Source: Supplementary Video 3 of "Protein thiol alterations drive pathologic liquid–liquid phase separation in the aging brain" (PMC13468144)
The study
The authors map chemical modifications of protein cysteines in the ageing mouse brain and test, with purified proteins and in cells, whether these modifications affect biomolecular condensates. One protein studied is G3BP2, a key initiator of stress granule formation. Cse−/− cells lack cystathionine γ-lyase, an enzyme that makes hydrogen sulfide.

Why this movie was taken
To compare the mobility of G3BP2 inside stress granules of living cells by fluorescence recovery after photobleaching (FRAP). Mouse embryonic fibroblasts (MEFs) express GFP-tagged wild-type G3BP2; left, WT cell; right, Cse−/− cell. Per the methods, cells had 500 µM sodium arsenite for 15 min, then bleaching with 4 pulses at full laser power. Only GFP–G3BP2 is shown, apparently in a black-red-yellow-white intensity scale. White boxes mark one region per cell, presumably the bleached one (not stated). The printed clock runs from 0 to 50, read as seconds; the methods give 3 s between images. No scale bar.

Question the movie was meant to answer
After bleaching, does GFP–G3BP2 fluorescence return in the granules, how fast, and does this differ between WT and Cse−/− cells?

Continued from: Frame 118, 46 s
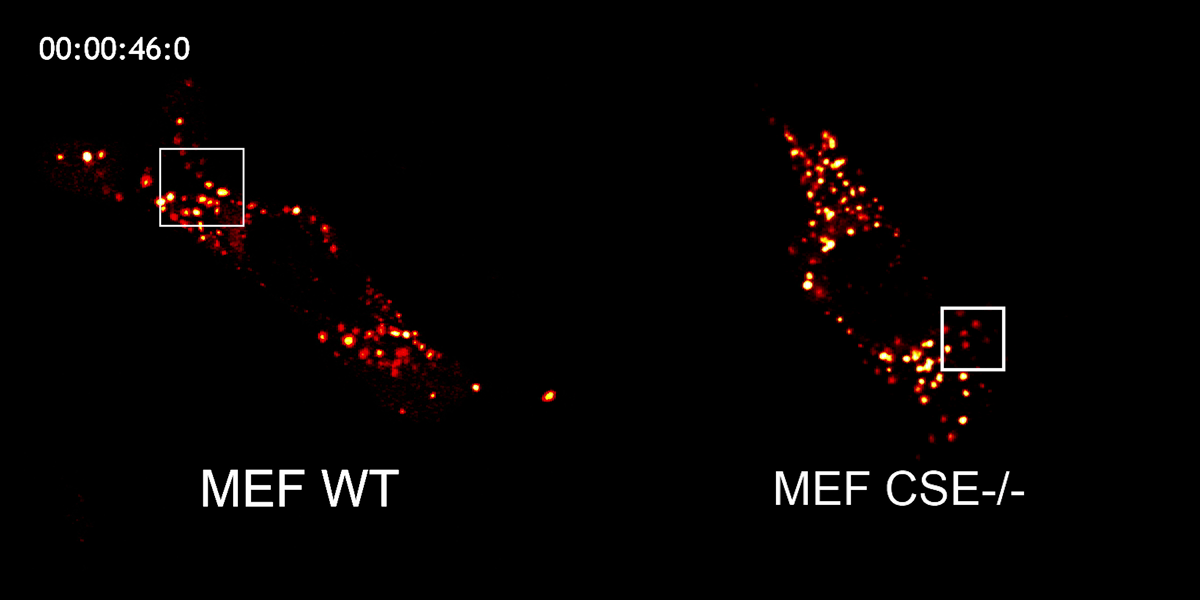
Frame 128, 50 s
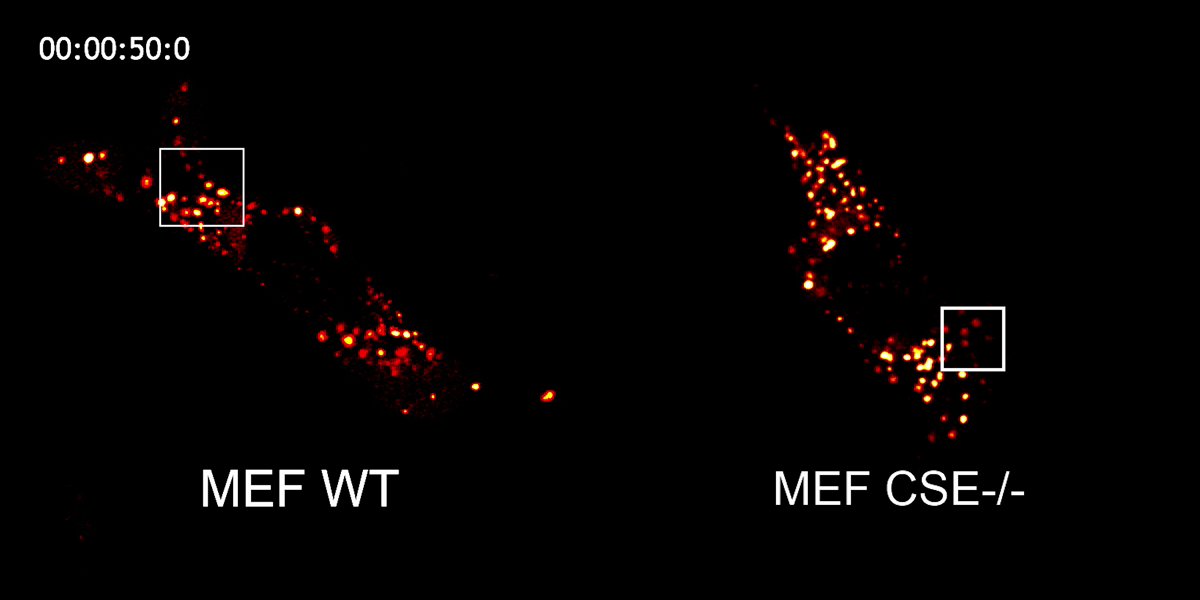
G3BP2 exchange shows no clear gain over the last few seconds. The refilled WT granule, about 45 s after bleaching, holds some 60–75% of its lost displayed signal. The boxed Cse−/− granules, about 47 s after bleaching, are still dim and slightly weaker than at 46 s, and they have drifted toward the cell body by about a granule diameter since bleaching, together with their surroundings. Fluorescence outside the bleached regions has also fallen, by roughly a third in WT and a fifth in Cse−/− since the first seconds, from imaging bleaching, focus change or both. This fading hides part of the refilling, so the WT return is probably more complete than it looks.

Over the whole movie, G3BP2 in the WT granule regains half its lost signal in about 15 s and keeps exchanging slowly for tens of seconds, with no firm evidence of a permanently held fraction. The Cse−/− granules regain at most about a third and then dim. This fits the idea that losing Cse, and probably persulfidation, makes G3BP2 less mobile. One cell each, bleached unequally, cannot establish that.

The outer granules of the WT processes still creep inward, consistent with slight retraction. The outermost one has been dimming gradually, more than its neighbours, probably leaving focus rather than dissolving.

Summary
Under arsenite, both fibroblasts hold G3BP2 in protein–RNA condensates, the stress granules, with a dilute cytoplasmic pool clearest in WT. FRAP tests whether unbleached G3BP2 replaces bleached molecules. Before bleaching (0–2 s), granules in both boxes shine. Bleaching darkens two boxed Cse−/− granules almost fully and dims others by about 3–4 s; in WT, the largest boxed granule goes dark by 5 s and neighbours dim partly. Signal then returns at the same granules, as expected if molecules swap while the condensates persist. The WT granule regains about half its lost signal by 20 s and climbs slowly until about 46 s. The two darkest Cse−/− granules regain about a third by 30 s, then all the boxed granules dim again to 50 s. Fluorescence outside the bleached regions falls by roughly a third in WT and a fifth in Cse−/−, so the slow WT gain is real and underestimated. WT therefore shows slow but extensive exchange, while the Cse−/− granules show a smaller visible exchange.

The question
Partly answered. GFP–G3BP2 does return in WT: half of the lost signal in about 15 s, and 60–75% of it by 50 s, more if overall fading is allowed for. No immobile fraction can be claimed. In Cse−/−, return peaks near a third and the later dimming prevents reading a plateau. This cell pair therefore supports lower mobility without Cse, but cannot establish a genotype effect or a rate constant. There is one cell each; bright granules saturate the display before bleaching; bleach depth differs; and partly dimmed WT neighbours gain little, so one granule carries the WT result. Timing is also uncertain: the WT image renews about every 2 s of printed time and the Cse−/− image about every 4 s, while the methods give 3 s. Compared at the seventh image after bleaching, WT has regained roughly 40–55% and Cse−/− about a third, a smaller gap. Replicate, normalised traces with true acquisition times are needed.

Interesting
First, in the WT cell's lower cytoplasm, a branched hazy patch sharpens early and from about 39 s separates a rounder lump. Its total signal falls by about a quarter rather than rising, so it may be reorganising or shifting focus, with no sign of net G3BP2 recruitment. Low confidence; rapid z-stacks would test this. In other cells given the same arsenite dose, granules grew and fused until about 20 min (PMC10824102), so some remodelling at this stage would not be surprising.

Second, the lowest Cse−/− boxed granule, incompletely bleached, loses over two-thirds of its remaining signal by 50 s. Loss of fluorescent G3BP2 in exchange for bleached molecules could contribute, but the already dark boxed granules dim at the same time, so a shared cause such as focus loss at the retracting margin is more likely. Photoconvertible G3BP2 would measure exit directly.

Third, outer granules creep inward in both cells, one lower Cse−/− granule moves faster than its surroundings toward a neighbour, and a small WT punctum runs outward early on. The movement is clear; its cause is not. Retraction seems likely for the outer granules, and transport or flow for the single ones. Membrane and microtubule markers, plus nocodazole, would separate these.

